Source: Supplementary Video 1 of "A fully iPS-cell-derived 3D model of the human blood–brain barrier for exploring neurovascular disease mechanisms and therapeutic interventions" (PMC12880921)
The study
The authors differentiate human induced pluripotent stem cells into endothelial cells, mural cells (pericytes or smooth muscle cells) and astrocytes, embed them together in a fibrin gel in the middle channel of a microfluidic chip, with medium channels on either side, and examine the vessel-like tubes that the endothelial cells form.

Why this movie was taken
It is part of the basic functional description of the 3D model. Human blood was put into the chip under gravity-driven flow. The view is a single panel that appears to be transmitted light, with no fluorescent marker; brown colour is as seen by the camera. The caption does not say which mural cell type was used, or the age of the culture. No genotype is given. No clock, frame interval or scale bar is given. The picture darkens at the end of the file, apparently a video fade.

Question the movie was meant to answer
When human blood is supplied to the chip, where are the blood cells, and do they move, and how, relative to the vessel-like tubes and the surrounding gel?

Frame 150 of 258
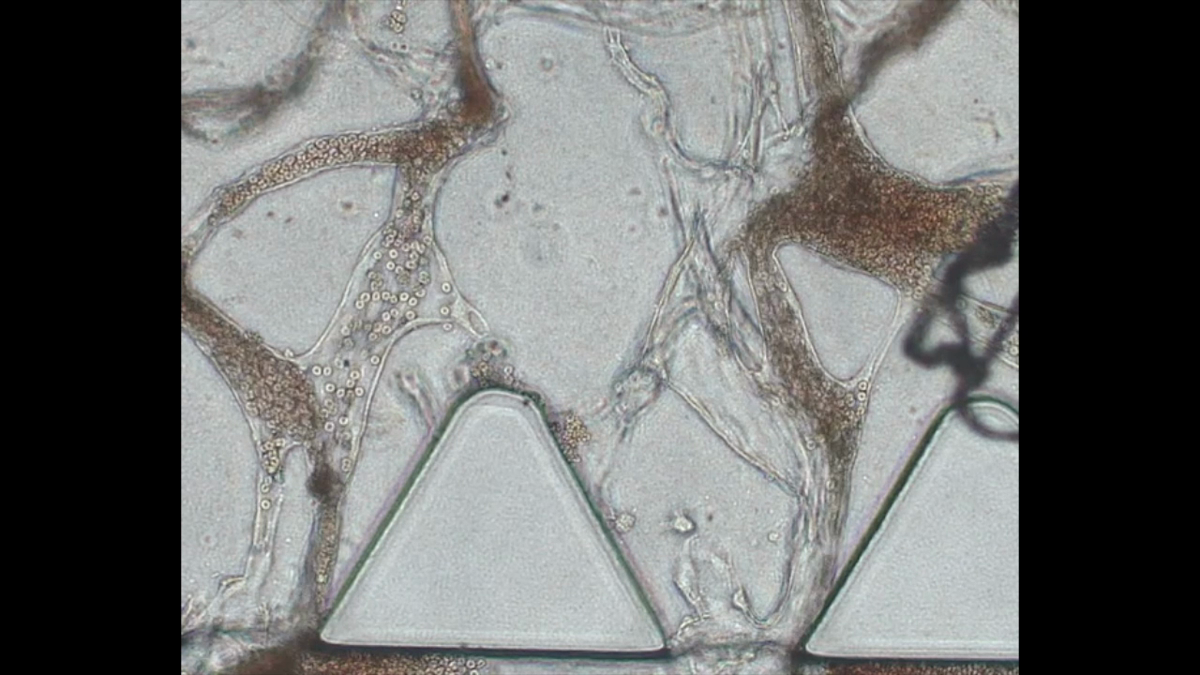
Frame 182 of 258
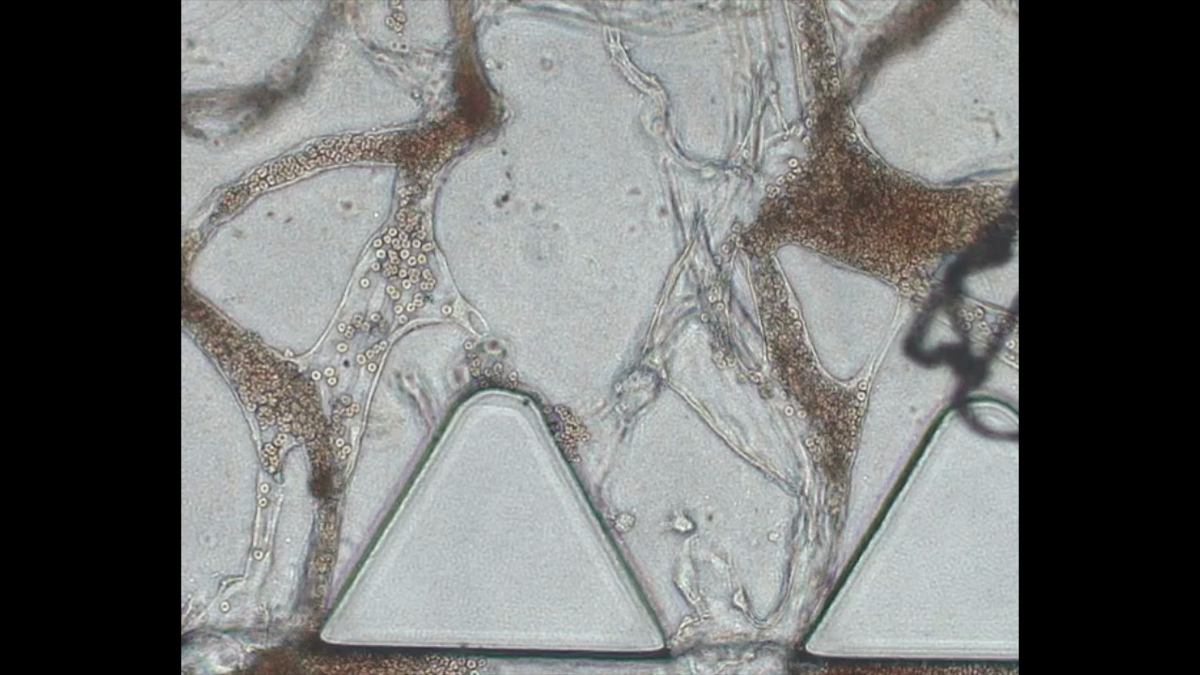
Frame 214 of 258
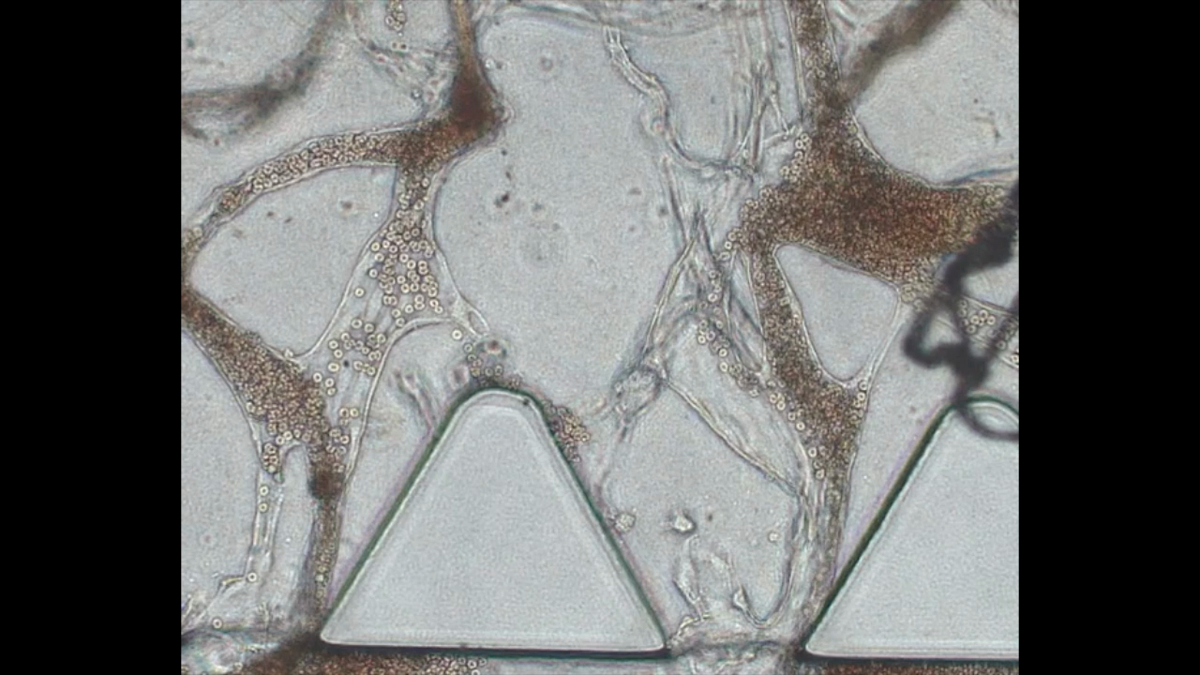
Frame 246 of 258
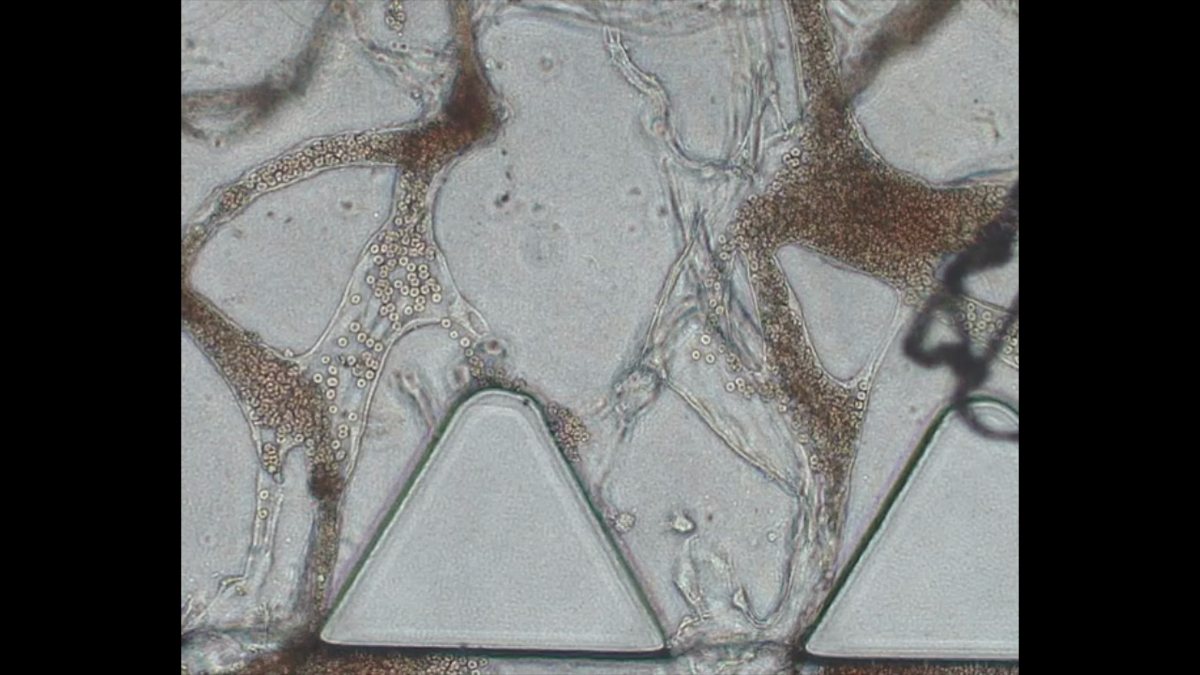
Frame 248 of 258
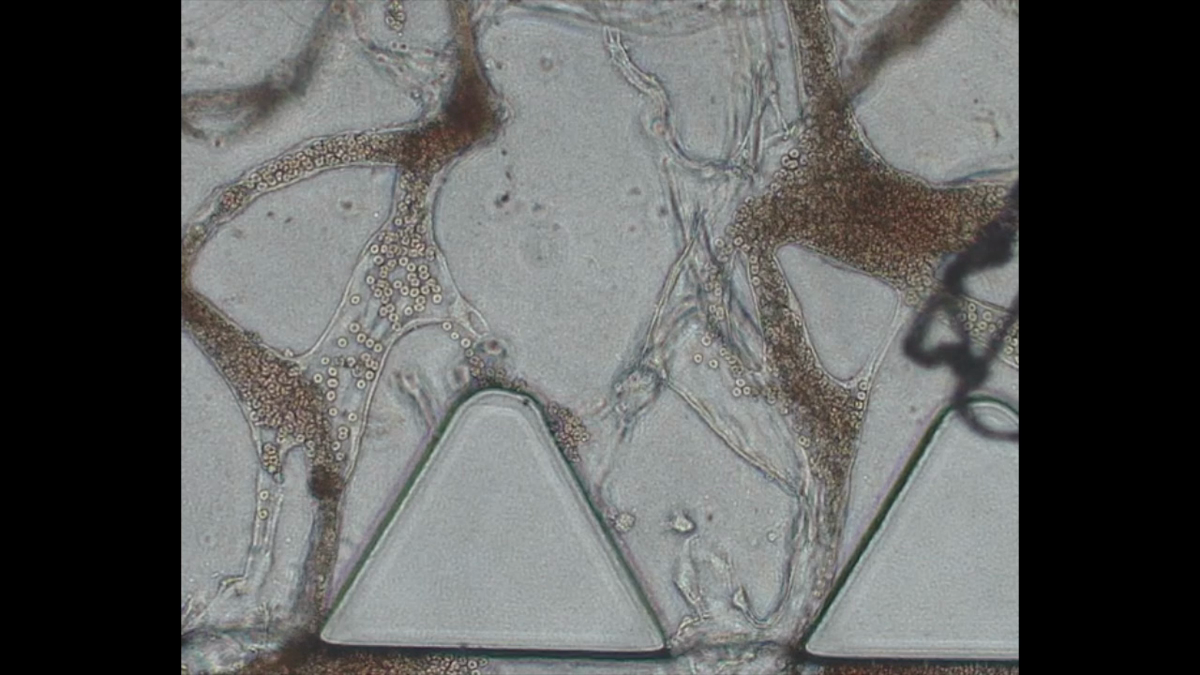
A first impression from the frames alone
Escaped red cells spread along the post and stop at the second cluster, suggesting a gel-post gap that drains plasma but filters cells. Seen: both clusters exist at frame 1, so cells reached the post before the movie. After the surge, cells appear along the post between the clusters, and by frame 246 more have gathered, while the open gel beside them stays clear. The file feeding this place advances net toward the post. Inference: steady entry needs an outflow or room to expand. With no red cells seen farther down the flank, plasma may drain through a gap too narrow for cells. The retention failure would then be partly a property of the chip boundary, not of the endothelial barrier.

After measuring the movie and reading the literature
Red cells creep along a chip post
In a blood-perfused vessel chip, at least four red cells move one way around a plastic post into a pocket on its side, but the movie cannot show whether they have left the vessel or whether plasma drains past them.

Neither test that would settle the claim can be run: there is no endothelial stain to show cells outside a vessel and no tracer to show plasma draining. The test that could be run for accumulation went against it. The second cluster covered 1110 px before the surge, 944 at the surge and 1129 at the end. All that follows is one path beside one post, in one movie; the only other movie has no blood.

What is seen is a side path. Clusters at the apex and flank of the post exist at frame 1. After a pressure surge at frame 131, three of three resolvable arrivals, at least four red cells, run from apex to flank. On the bridge between clusters, cells advance 15.5 px in frames 151-187 but 5 px in 188-243, while the feeding file still advances 25 px. The distal end of the cluster and the gel upstream stay near zero. The flow is not perfectly one-way: both stretches step back briefly near frame 188. The post is fixed, and the gel shifts about half a pixel and recovers, as expected of an elastic pulse.

Whether the path ends at the second cluster is open. About 50 px farther along the edge, two small features changed in the surge step and did not recover, while four of four other post-edge patches did not change. Yet one of those unchanged patches lies between the cluster and these features, so no connection is seen. A red-cell template did not identify them. They may be squeezed cells or a disturbed cell process.

My reading is that pressure loads a path along the post, which then jams. An unlined seam and a blind sprout lying on the plastic are about equally good: the feeder has visible walls, but none is resolved around the flank cluster. Drainage is possible, because the feeder keeps moving without visible cluster growth. It is not shown: the bridge nearly stops, and packing, stacking in depth or elastic room could take up so few cells.

The paper says blood and dextran perfuse 'without leakage'. Its blood panel shows no post; its dextran panel has coloured post outlines of unstated origin. Its Methods exclude dextran regions leaking from the start and name technical deficits of the chip. The nearest other paper opened seeds side channels to stop tracer entering the gel. What is left as new is one example of red cells at the post surface: a caution for where to measure, not evidence about the endothelial barrier.

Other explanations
1. Blind endothelial sprout lying on the post, cells still in a lumen (about 45%; the real alternative to a seam). For: curved feeder walls and an oval nucleus-like body at the tip. Against: no wall resolved around the flank cluster, though brightfield may miss one.
2. Pocket that fills and stops, no drainage (about 55%; compatible with either a sprout or a seam). For: decaying speed, no net flank growth, backward step near 188, elastic gel, unchanged stretch beyond the cluster. Against: persistent feeder creep and the lasting change about 50 px beyond.
3. Drift, refocus or splice (under 5% for the tracks). Against: static post, recovering gel, near-zero displacement controls. A cut between 130 and 131 cannot be fully excluded for the abrupt cluster loss.
4. Red cells leaking into open gel (about 5%). Against: residual change in clean open-gel boxes is at most 1.8 (gel middle) and 1.6 (right of flank), against about 8.5-9 median at loop and spot.

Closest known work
Nearest: PMC12880921 (source, opened): excludes regions leaking at t = 0 and names technical deficits of the chip. Left as new: a specific place (post surface), red cells rather than dextran, and their jamming, in one example.
PMC8861308 (opened by keyword): seeds medium channels with endothelial cells to prevent tracer leaking from channel to gel, and leaves micropost areas out of network measurements. Same class of boundary leak, but at the gel-medium face, no blood.
PMC8705798 (opened by keyword): gaps in an immature side monolayer pass ion current; no cells along posts.
PMC8876009 (opened by keyword): dextran and particles in a post-separated chip, reported 'without leakage'; the opposite result.
PMC10171804 (opened by keyword) and PMC11252484 (opened, no keyword match): related brain vessel networks; nothing on red cells at posts in what was returned.
Ten searches (titles and abstracts only) found no report of red cells in a gel-post seam.

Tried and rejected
Brown area as proof of accumulation: no net gain. Naming the distal loop a red cell: template fails. Gap widening from gel displacement: under 0.6 px, not resolvable. First control boxes in a check overlapped vessels or the spot itself (gel box maximum 28, 'right of flank' 9.3), so they were replaced by clean boxes; one of those, the left gel island (maximum 20.9, median 0.9), still touches a high-change region and is not used. First distal displacement control crashed, rerun in a check. Caption fade shifts colour before about frame 118; only frames from 121 on are compared for colour. Rows every 15 frames are compression.

